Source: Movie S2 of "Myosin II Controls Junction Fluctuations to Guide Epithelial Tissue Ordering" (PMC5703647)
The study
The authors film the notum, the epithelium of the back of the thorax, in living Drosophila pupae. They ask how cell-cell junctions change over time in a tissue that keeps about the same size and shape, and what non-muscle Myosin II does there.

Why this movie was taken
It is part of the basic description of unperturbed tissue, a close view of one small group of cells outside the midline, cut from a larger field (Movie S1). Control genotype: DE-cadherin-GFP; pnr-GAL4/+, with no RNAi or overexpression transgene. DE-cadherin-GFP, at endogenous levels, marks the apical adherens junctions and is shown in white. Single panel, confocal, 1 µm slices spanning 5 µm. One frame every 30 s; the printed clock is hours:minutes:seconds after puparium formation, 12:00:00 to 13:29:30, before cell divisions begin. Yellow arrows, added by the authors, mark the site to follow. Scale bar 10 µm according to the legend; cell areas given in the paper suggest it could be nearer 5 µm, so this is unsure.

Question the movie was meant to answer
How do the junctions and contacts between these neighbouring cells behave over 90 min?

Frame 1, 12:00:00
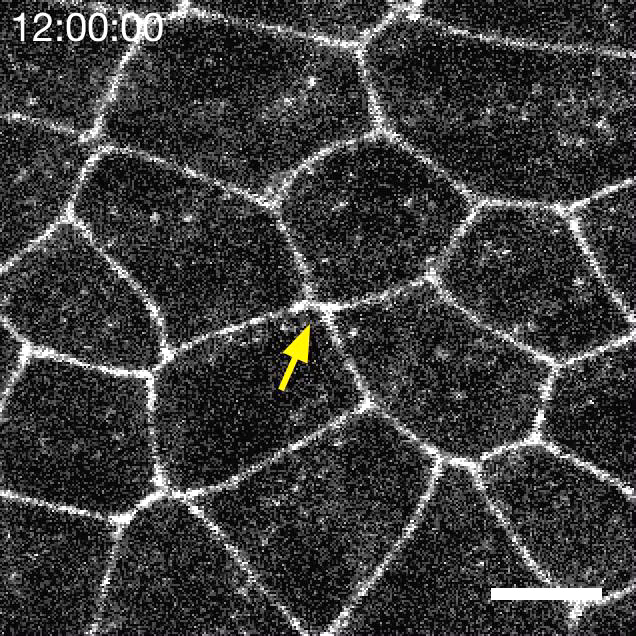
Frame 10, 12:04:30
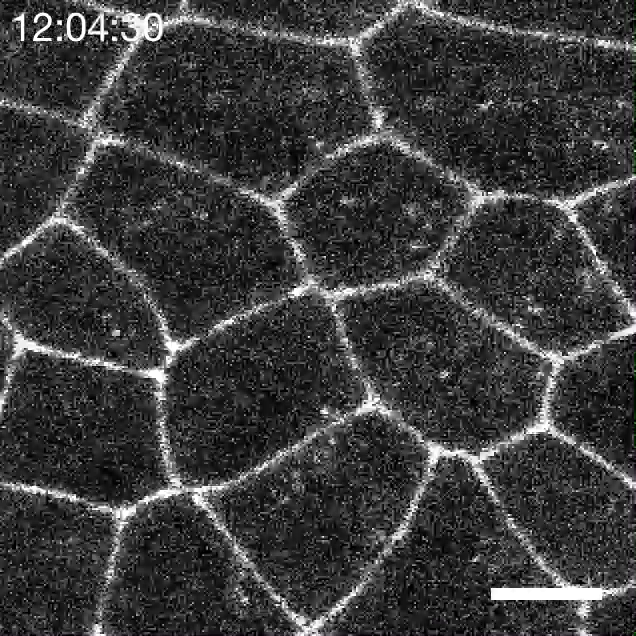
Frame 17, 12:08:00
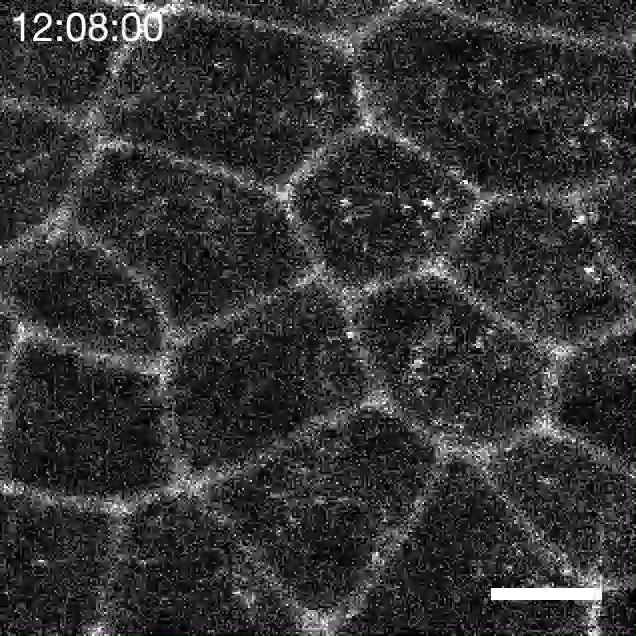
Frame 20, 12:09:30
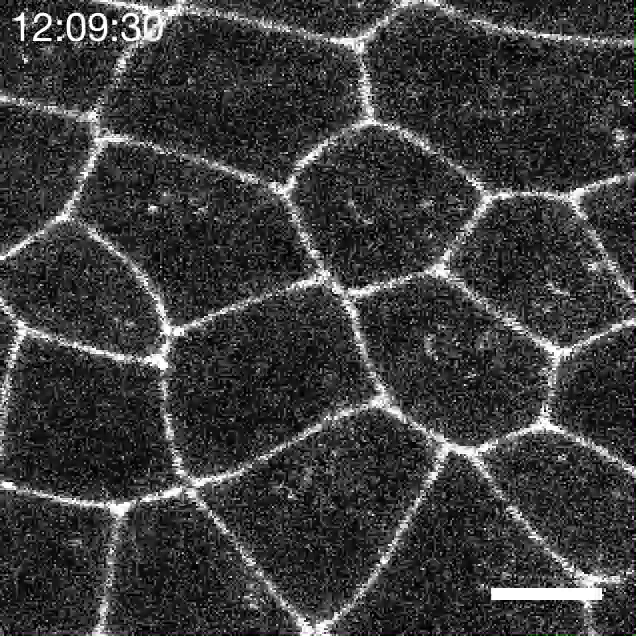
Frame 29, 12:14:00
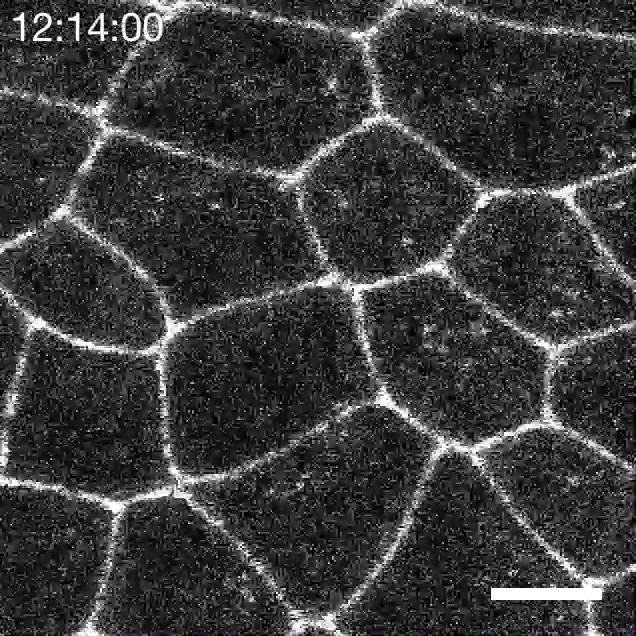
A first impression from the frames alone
The exchanges that last share one orientation; the one in the opposite sense is undone. Three contacts between cells stacked above one another close: upper/lower-left, lower-left/cell left of the lower cell, and the lower cell's short far border. Contacts between the cells on either side replace them and persist. The only exchange in the other sense, at the upper-left cell's far corner, reverses. This qualifies the summary's claim that the movie argues against directed rearrangement: individual contacts fluctuate, but the outcome may be weakly biased by tissue stress or planar polarity. Counterexamples are the contact beneath the lower-right cell, which closes and reopens with its original partners, and the shrinking border above the upper cell. With so few events, chance is a real alternative.

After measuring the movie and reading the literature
Lasting neighbour swaps mostly share one direction
In one fly's back epithelium, 7 of 8 lasting neighbour swaps replaced a contact lying along one image axis with a contact across it, but one lasting swap went the other way and so few events in a single animal cannot rule out chance.

Epithelial cells swap neighbours when one contact shrinks to a point and another opens at right angles. The deciding test, the angles of such swaps in other flies, cannot be run here, so whether they are biased stays open.

The description holds in this small patch. Segmentation and tracking, checked against raw crops, show 3 of 3 lasting swaps closing a near-horizontal contact (152, 168, 177 degrees) and opening a steep one (73, 63, 102). The one swap of the opposite sense, at the upper-left corner, appeared at frames 98-144 and reverted. The contact beneath the lower-right cell closed briefly and re-formed with its original partners. The lower tip starts almost as a four-way point, so its loss is weaker.

It is not a rule. In the parent field of the same fly, 7 of 8 lasting swaps have this sense, but one of the opposite sense (19/20 to 14/22) lasts to the end. Of the three swaps of the opposite sense, two reverse; one brief swap of the majority sense also reverses. A stricter final length gives 5 of 6. Outside the patch that prompted the idea it is 4 of 5, or 2 of 3 strictly. The p values are 0.07 and 0.22, or 0.11 and 0.23 against the 60% of short contacts that were already near-horizontal. None is convincing, and the criteria were chosen after seeing the events.

One measurement points towards a bias. Over the movie the 32 interior cells show no tissue shear (0.000) but elongate along the horizontal by 0.023, leaving a rearrangement shear of -0.023 (CI -0.044 to -0.001). Unchanged tissue shape therefore does not by itself exclude oriented swaps. But the interval barely misses zero, the same swaps feed it, and the share of near-horizontal junctions hardly changed (0.589 to 0.574).

The paper says lost and gained junctions had no orientation bias, citing Figure 1D, which shows arrows without an angle distribution. It reports no Myosin or Bazooka polarity by angle, against a planar cue though not against external stress. The nearest opened papers map rearrangement tensors in this tissue, averaged over 14-28 h (PMC4811803), and model oriented swaps with cell elongation at fixed boundaries (PMC8942949).

Seen: orientations and reversals in one fly. Inferred: that image horizontal is the head-tail axis, from Figure 1A. Untested: any cause. Chance is most likely (about 65%); a real weak bias about 15%.

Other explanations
1. Weak directional bias from tissue stress or a planar cue, with cells elongating to compensate: about 15%. For: 7 of 8, residual shear -0.023. Against: one fly, 4 of 5 outside S2, a lasting opposite exchange, no Myosin or Bazooka polarity by angle.
2. Selection on an elongated background: about 15%. For: 14 of 23 junctions under 18 px at the start of S1 were already near-horizontal and cells start elongated along the horizontal (0.172); against a 60% baseline 7 of 8 gives one-sided p 0.11 and 5 of 6 gives 0.23. Against: it does not say why the gained contacts last.
3. Segmentation, drift, focus or the movie's end: about 5%. Against: the main S2 events are visible in raw frames. For: weak S1 events, 42/49 to 43/51 (ends near a four-way point, about 2 px) and 31/47 to 33/42 (complete only at frame 147, about 6 px). Lasting means to the end of the movie; the authors censor such events too (Fig. S1B).

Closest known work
Nearest opened: PMC5703647 (source; passages): same movie and question, states no bias. What is left as new is only the signed tally in one fly, with reversals split by sense, and the shear balance.
PMC4811803 (Guirao 2015; passages): same tissue, tensor maps of rearrangement, shape change and division averaged over 14-28 h; notes that reversed rearrangements cancel in a tensor count. Differs: the averages are later and span tissue deformation; a scutellum movie starts at 11:25 h, so I cannot say the earlier window was never analysed.
PMC8942949 (active T1 vertex model; passages): with fixed boundaries and anisotropic bond tension cells elongate along one axis and T1s open bonds across it, the pattern suggested here. Differs: theory, with wing and germband as examples.
PMC4574473 (pupal wing, abstract only): cell shape and rearrangement balance, other tissue.
PMC11756375 (germband, abstract only): directed T1s in a polarised tissue.

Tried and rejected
First segmentation run gave no output, redone in a check. Over-segmented seeds merged by boundary intensity. Shear inside S2 is unusable: 4 interior cells, residual -0.083, CI -0.136 to +0.211. Scoring Fig. 1D abandoned as too coarse. First elongation measure (covariance ratio, paired change 0.045 +/- 0.018 s.e.m.) gave the same sign as the log-ratio tensor that replaced it. Left out of the tally: 37/47 (border, only from frame 173), 8/15 with 10/14 (near four-way throughout), 43/55 (near-horizontal, reaches a four-way point only at the end). Counted as reversed: 22/24 to 19/31 and the upper-left corner (opposite sense), 34/45 to 39/43 (same sense, 6 frames, 4 px). Thresholds for lasting were chosen after seeing the events.

